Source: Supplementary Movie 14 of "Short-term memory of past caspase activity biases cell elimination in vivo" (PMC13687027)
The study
The authors image the notum, a single-layer epithelium on the back of the thorax, in living Drosophila pupae, and ask what decides whether a cell dies or survives after caspase activation. They use optoDronc, an optogenetic Caspase-9 (Dronc) that clusters and becomes active under blue light.

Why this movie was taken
It examines microtubules after a mild, sublethal optoDronc pulse. The pupa, about 20 h after pupa formation, carries UAS-αtubulin::mCherry (greyscale, labels microtubules) and UAS-optoDronc, with the pnr-Gal4 driver, active across most of the notum. The genotype also has a membrane marker, Cd4::mIFP, not labelled in the frames seen. Single panel; the cyan box and label in the first frame mark the area given the pulse, the lower half of the image; the upper half is the unexposed comparison. Anterior is probably left, as in the paper's other notum movies. The printed clock runs from 3 to 300 min over 100 frames, about 3 min apart. The scale bar length is not known.

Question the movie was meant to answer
Does microtubule organisation differ between the exposed and unexposed halves over time, and if so, how?

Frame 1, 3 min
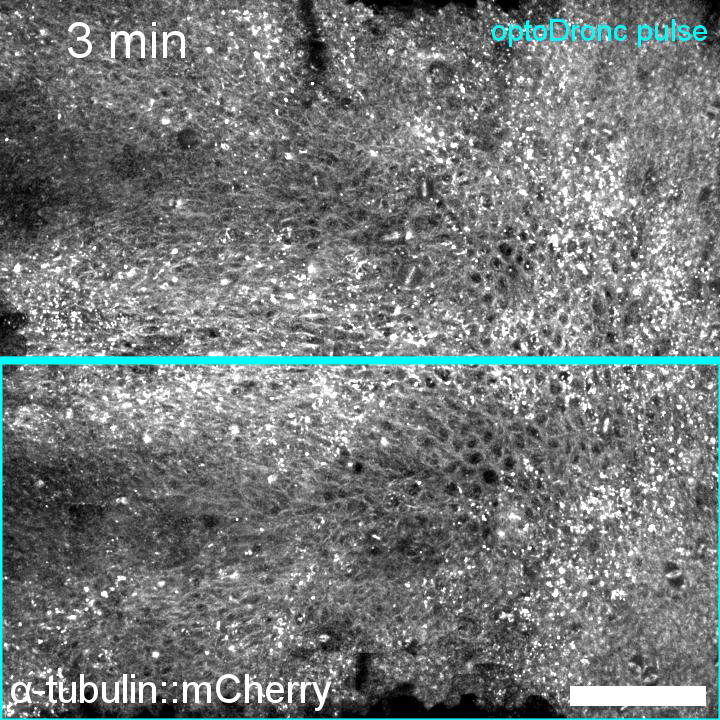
The notum is a single sheet of epithelial cells, and the αtubulin::mCherry in them labels both microtubules and free tubulin. Microtubules carry cargo, position nuclei, build mitotic spindles and help the apical side of a cell resist being squeezed. Dronc is an initiator caspase that activates effector caspases. In earlier work on this tissue, effector caspases led to loss of the apical microtubule network, which helped dying cells constrict and leave the sheet. A sublethal pulse therefore asks whether cells that survive caspase activation also remodel their microtubules, and whether that alters their later fate.

At 3 min the two halves look alike. Cells on both sides hold a fine filament mesh, drawn out along the probable anterior-posterior axis near the border between the halves, which probably lies close to the midline. More posteriorly, nuclei exclude tubulin and appear as dark discs where the optical plane cuts deeper into the cells. A few cells are dividing, with compact spindle-like bars in both halves, so microtubule assembly is working. Bright puncta are abundant in both, perhaps tubulin clusters or mCherry in lysosomes. Their patchiness, and the uneven depth of focus, predate any visible response, so each region should be compared with itself over time.

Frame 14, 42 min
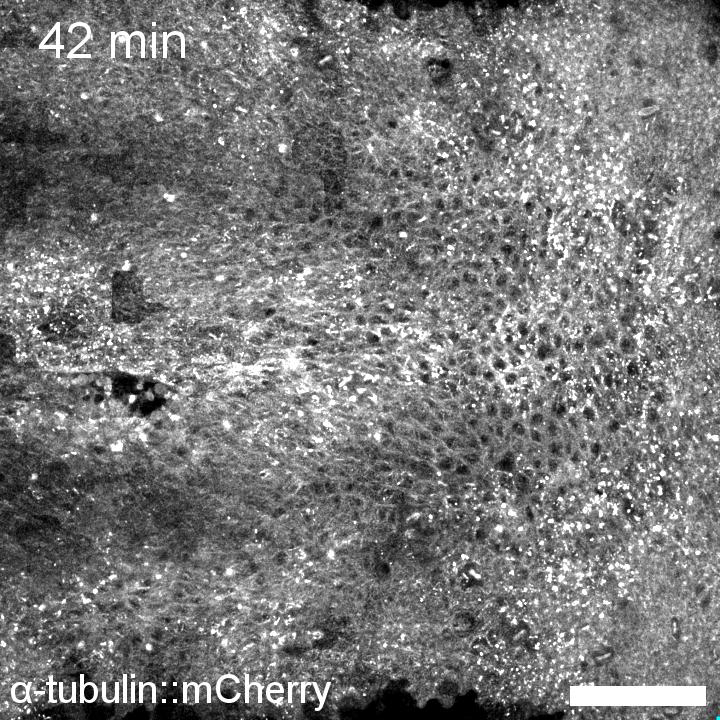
Most cells in both halves keep their filament mesh, so the pulse has caused no general loss of microtubules by 42 min. Spindle-like bars in both halves show that dividing cells still assemble microtubules. The nuclei that become easier to see in the posterior midline on both sides probably reflect a deeper optical plane.

The clear change is local. Just inside the exposed half, near the anterior midline, tissue gives way at about 30 min to a gap that widens by 42 min and holds rounded, tubulin-bright bodies. These are probably dying cells or their fragments, though blood cells are possible. The midline is prone to cell death in normal development, so the extra Dronc may have pushed several neighbours over the threshold together, opening the sheet faster than survivors could close it. A chance tear, or a projection dipping below the epithelium, would look similar; straight-edged dark patches elsewhere are projection errors. One site cannot establish that the pulse caused it.

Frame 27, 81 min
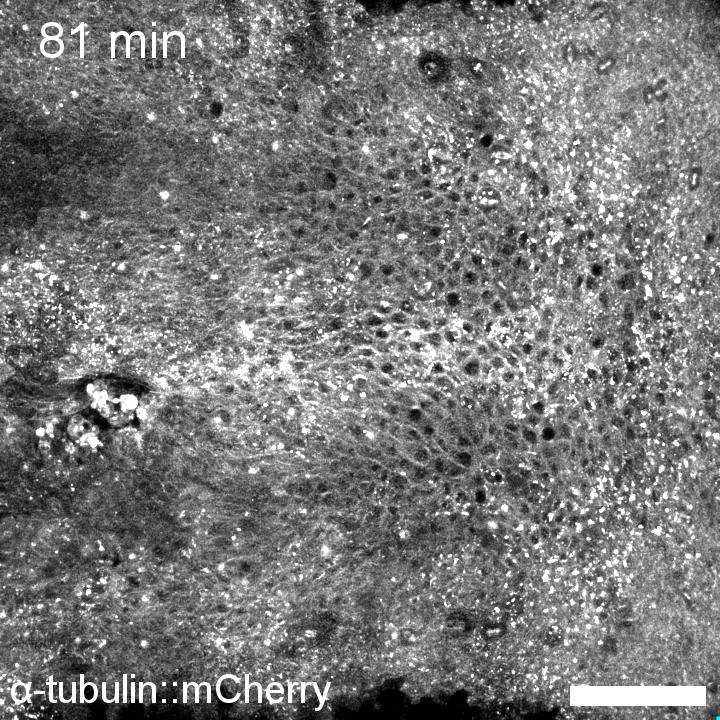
Phagocytes are probably clearing dying-cell debris at the anterior midline gap. Large rounded cells fill it, with dark vacuoles and bright inclusions that shift and regroup within minutes. The empty space peaks at about 66 min and roughly halves by 81 min as these cells occupy it. This weakens my earlier preference for dying cells alone, though swollen, fragmenting epithelial cells could look alike. The tubulin signal does not separate them: macrophages could carry it as eaten epithelial fragments, or could make it themselves, because pannier is also needed for macrophage-like blood cells to develop in the larva (PMC3291509) and pnr-Gal4 may be active in them. The gap has shifted and changed shape without spreading steadily, so the damage stays local. The view may also pass below the sheet here.

Elsewhere, surviving cells on both sides keep their filament mesh, and filaments still curve around nuclei in the exposed posterior region. Paired bars in both halves, probably late spindles, suggest that division continues. Nuclei become visible further anteriorly on both sides, pointing to a shared change in tissue depth or focus. So no general microtubule difference attributable to the pulse is evident by 81 min; a sublethal effect, if any, is slower or subtler.

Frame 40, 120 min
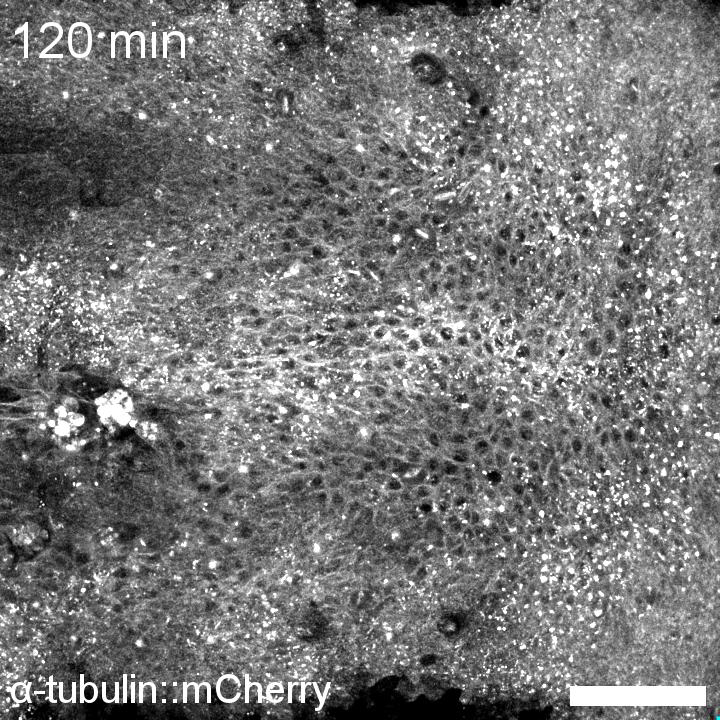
The cells at the anterior midline site are probably concentrating engulfed debris. Their separate bright inclusions and dark vacuoles regroup between 81 and 99 min, then pack into two dense clusters by 120 min, which fits phagosomes gathering and fusing, though dying cells condensing would look similar. Dark space persists around them, so the sheet has not clearly resealed. Long filaments run toward the gap from its anterior side by 114 to 120 min, perhaps in neighbours stretched by it, or in deeper tissue.

A second large, rounded, granular body appears by 99 min in the exposed anterior region and persists, with no similar opening around it. It may be another phagocyte, but does not show that a new epithelial cell died.

Elsewhere, cells in both halves retain filaments around their nuclei. Midline filaments become more distinct and aligned, but across the border, so shared stretching or focus explains this better than the pulse. Still no exposed-half-wide microtubule loss is visible.

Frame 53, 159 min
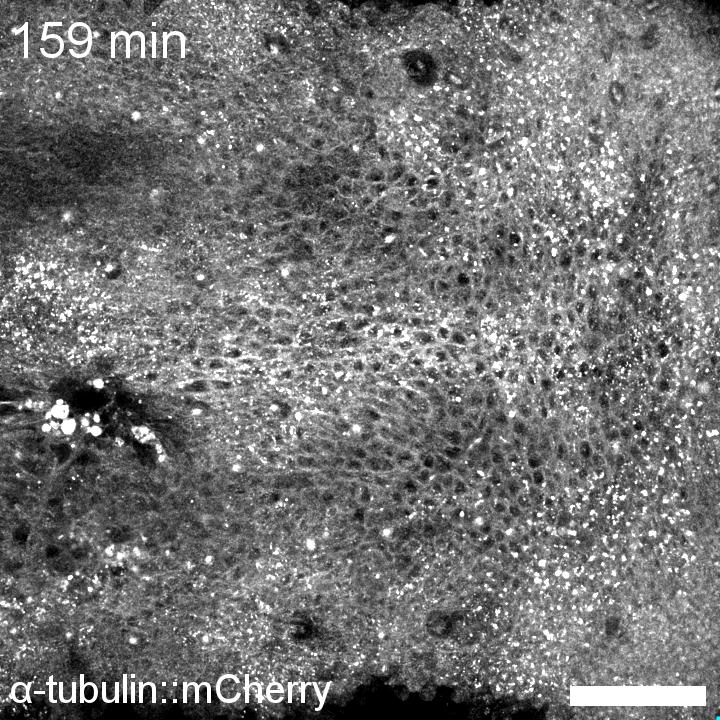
The debris-laden cells at the anterior midline are dispersing, probably as macrophages move off or sink out of view, and the opening beneath them enlarges. The largest cluster loosens by 132 min and is mostly gone by 141 min, and the tubulin-poor area more than triples between 120 and 159 min. The site had therefore not been healing under the debris, although a projection dipping further below the sheet would widen it in the same way. A smaller granular group beside it stretches into a tapered chain pointing away from the gap, as a migrating phagocyte would. The tight packing at 120 min was brief, which weakens my idea of phagosomes steadily fusing. The second granular body, in the exposed anterior region, breaks into bright beads by 132 min and is lost from its place by 141 min; a fainter granular patch appears a little further posterior by 150 to 153 min, so it may be the same cell moving.

Filaments now converge on the cavity from several sides, perhaps as neighbours are drawn toward an unclosed hole, although deeper tissue could look the same.

Further from the gap, cells in both halves keep filaments around their nuclei, while the aligned midline filaments become less distinct, supporting a focus or tissue-depth effect. The exposed half still shows no general microtubule loss.

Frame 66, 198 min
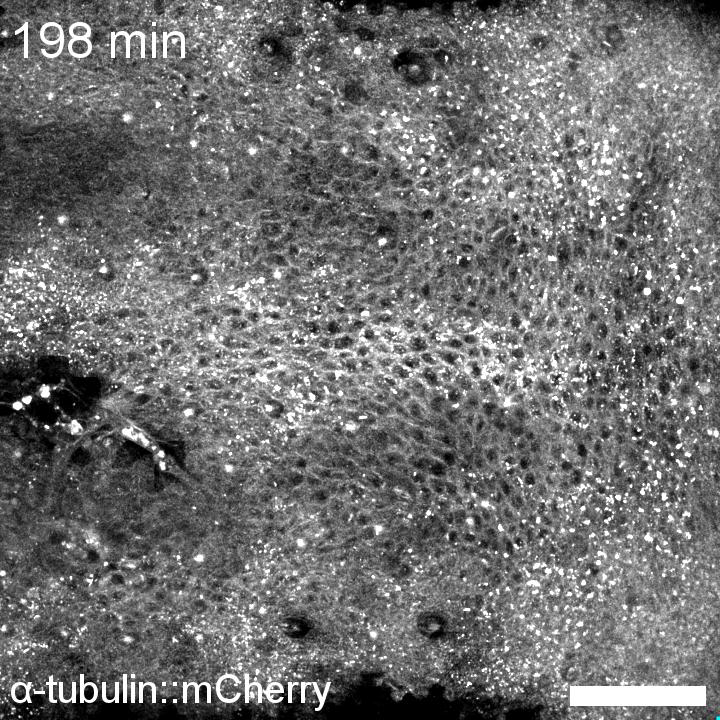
The opening at the anterior midline keeps enlarging, its tubulin-poor area growing by more than half between 159 and 198 min, and probably offers a view beneath the epithelium, where phagocytes and fibrous processes lie. Its edges become blocky and straight by 192 to 198 min, as a projection dipping too deep would give, so part of this growth may be a change in viewing depth, and I now doubt my earlier account of an unclosed hole drawing in its neighbours. The large inclusions shrink or leave view after 177 min, leaving small beads joined by fine strands, consistent with phagocytes digesting cargo or moving away. The tapered chain stays beside a tubulin-rich band that sharpens from 186 min, which weakens my idea that it is migrating. That band may be the basal extension of tendon cells, which are already under tension with flight muscle at about this age (PMC6453563), but it could equally be stretched epithelium.

A granular cluster in the exposed anterior region brightens, appears as two groups at 195 min, then fades by 198 min, again suggesting movement or focus.

Elsewhere cells keep filaments around their nuclei on both sides. In the posterior pair of large lateral bristle organs, a tubulin-bright core starts to show at about 186 min in both halves. Still no exposed-half-wide loss of microtubules is visible.

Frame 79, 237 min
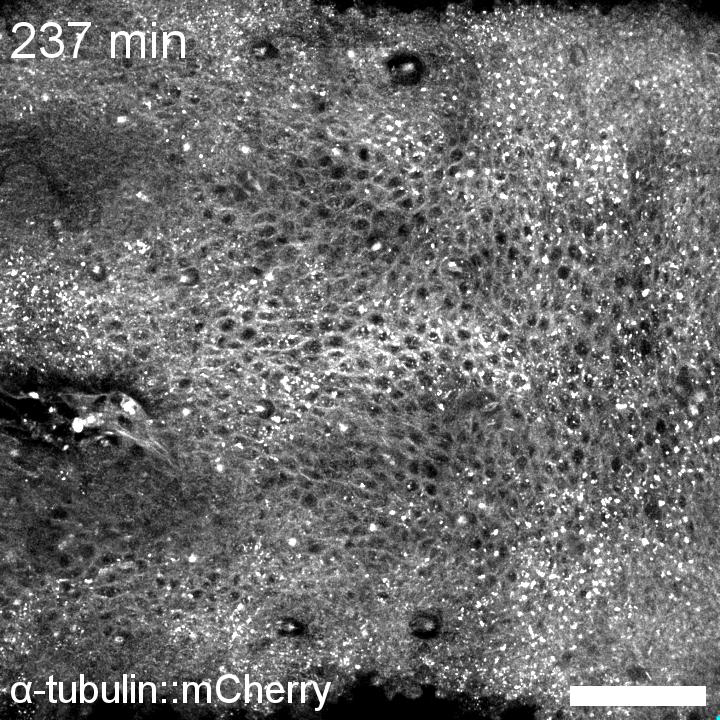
At the anterior midline, the tubulin-rich band now looks more like an anchored, stretched cell than a crawling phagocyte. Its microtubules form a loop around bright inclusions at 204 to 210 min, then spread from 219 min into a bundle tapering posteriorly. Filaments this continuous imply a cell that makes the labelled tubulin itself, so I favour epithelial or tendon cells, with debris inside them or in phagocytes lying against them. Blood cells are not excluded, because pannier also acts in their development (PMC3291509) and the driver may be on in some of them. Alignment along the taper fits pulling along that axis. The dark space around the band changes outline, but its total area does not shrink, so the opening shows no sign of closing.

Elsewhere, filaments outline nuclei more clearly, most obviously in the unexposed central region but also in exposed cells, so depth could explain the difference. In the large lateral bristle organs the tubulin-bright cores lengthen and brighten on both sides, so exposed cells there are probably still building microtubules. Spindle-like bars in both halves suggest continuing division. Small dark discs with bright centres sharpen on both sides of the border, perhaps developing small bristle organs. Nearly four hours on, the exposed half still shows no broad microtubule loss.

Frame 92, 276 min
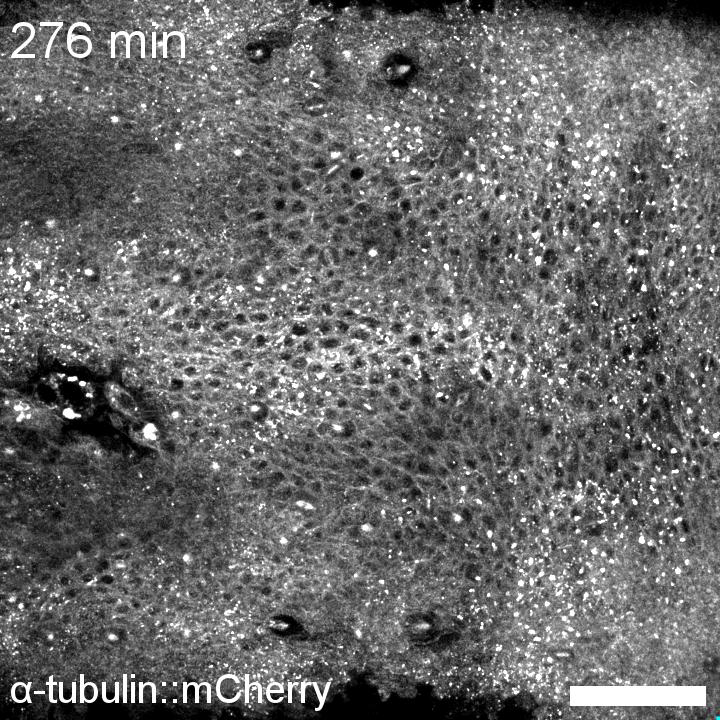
The tubulin-rich band at the anterior midline does not hold its stretched form. Its posterior taper shortens by 249 min. By 264 to 276 min the site holds a large rounded cell, with bright inclusions around dark vacuoles, beside a separate oval body and a compact bright mass. This rapid change again favours phagocytes carrying debris over stretched epithelium, although a dying cell rounding up would look similar. Fine filaments still line one edge until about 270 min, so epithelial or tendon processes may lie alongside. The dark space is rearranged around these bodies but stays about as large as at 237 min, so the opening is neither closing nor clearly spreading.

Just on the unexposed side of the midline, one cell appears to go through mitosis: its nucleus looks large and dark at 243 to 252 min, tubulin fills a rounded area there by 255 min as the nuclear envelope opens, and a spindle-like bar is clear by 264 min. Spindle-like bars persist in both halves at 276 min, as do filaments around nuclei. The exposed half still shows no broad microtubule loss.

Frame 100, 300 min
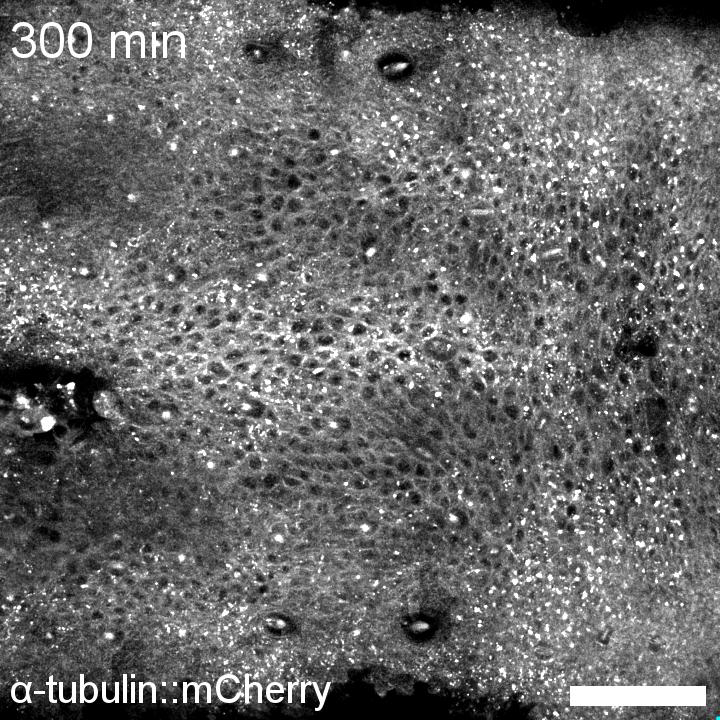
Surviving cells keep their microtubules to the end. At 300 min, filaments still outline nuclei in both halves, and spindle-like bars are clear in the unexposed posterior region. A large, rounded, tubulin-filled cell near the posterior midline may be entering mitosis. Any caspase activity left by the pulse has therefore not visibly dismantled the network across the exposed half, although a modest apical loss would need measurement at matched depth.

At the anterior midline, the oval body becomes wedge-shaped with fine filaments by 291 min, then rounded, with a filament bundle running posteriorly from it at 294 to 297 min. At 300 min that bundle is fainter and broken but still lies along the same line, so it may be a process of this cell or a fibre of the neighbouring epithelium or a tendon cell. A mobile phagocyte remains possible. The opening's posterior edge lies further anteriorly while nearby bristle organs barely move, but its dark area is about the same as at 276 min, so this is a shift in position or viewing depth rather than demonstrated closure. A dark patch at the posterior midline fluctuates and enlarges after about 285 min; it holds no debris-laden bodies and is probably a projection dip, not a second wound.

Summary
The notum is an epithelial sheet whose cells use microtubules for transport, nuclear positioning, division and resistance to apical squeezing. In other work on this tissue, effector caspases, which Dronc activates, led to loss of the apical network and so helped dying cells leave (PMC9233712). Here αtubulin::mCherry shows a similar filament mesh in both halves at 3 min, and surviving cells on both sides keep filaments around their nuclei through 300 min. Spindle-like bars recur in both halves, so dividing cells can probably still assemble microtubules.

The main disruption is local. From about 30 min an opening appears near the anterior midline, just inside the exposed half. Rounded, debris-laden cells fill it by 81 min, cluster tightly at 120 min and disperse by 159 min. As they leave, the tubulin-poor area grows about fivefold between 120 and 198 min, then stays nearly constant to 300 min; the matching site on the unexposed side shows no such opening. Fibrous processes dominate at 237 min, and rounded bodies return by 276 min. I favour phagocytes clearing dead cells beside stretched epithelial or tendon cells, but their identities are unproven, and projection errors may exaggerate the opening.

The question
Partly answered. I see no sustained difference in microtubule organisation across the exposed half. In mirrored areas posterior to the opening, mean tubulin brightness falls by about 11% in the unexposed half and 14% in the exposed half, while filament contrast relative to local brightness does not fall in either. This argues against a large, general loss after the sublethal pulse, and fits survivors keeping or quickly restoring their network. The anterior midline opening is an exception, but a single site cannot be attributed to the pulse. In a related movie of this study, with a mild pulse over the whole notum, scattered and clustered deaths left the junctional sheet visibly continuous for most of 90 min, so such an opening is not the usual outcome. A modest apical loss could be hidden, because focus varies, bright puncta are patchy and free tubulin adds background. The movie shows neither caspase activity nor cell outlines. Depth-matched measurements in several pupae are needed.

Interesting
1. Large lateral bristle organs develop bright, elongated cores within dark surrounds in both halves, with the posterior pair starting together at about 186 to 210 min. This could be microtubule assembly in developing shaft cells, proceeding on schedule despite the pulse. I am fairly confident of the organs, less of the cell type. Shaft and socket markers, with growth timed on each side, would test it.

2. Phagocytes may gather and disperse repeatedly at one midline site, perhaps because debris keeps being supplied. I am moderately confident of the mobile, debris-laden cells, but not of their identity or link to death. The tubulin label cannot decide, since pannier also acts in blood-cell development (PMC3291509) and the driver may be on there. A blood-cell label plus a caspase reporter, with unpulsed controls, would show whether deaths precede arrivals.

3. Tubulin-free nuclei become visible progressively further anteriorly in both halves from 3 to 300 min. The tissue itself drifts anteriorly, by roughly a quarter of the scale bar from 93 to 300 min, which is too little to explain the spread. Nuclei may be moving apically, or the sheet may be flattening, as part of normal development. My confidence is low, since focal drift would do the same. Nuclear and apical junction markers in full-depth stacks would separate these.

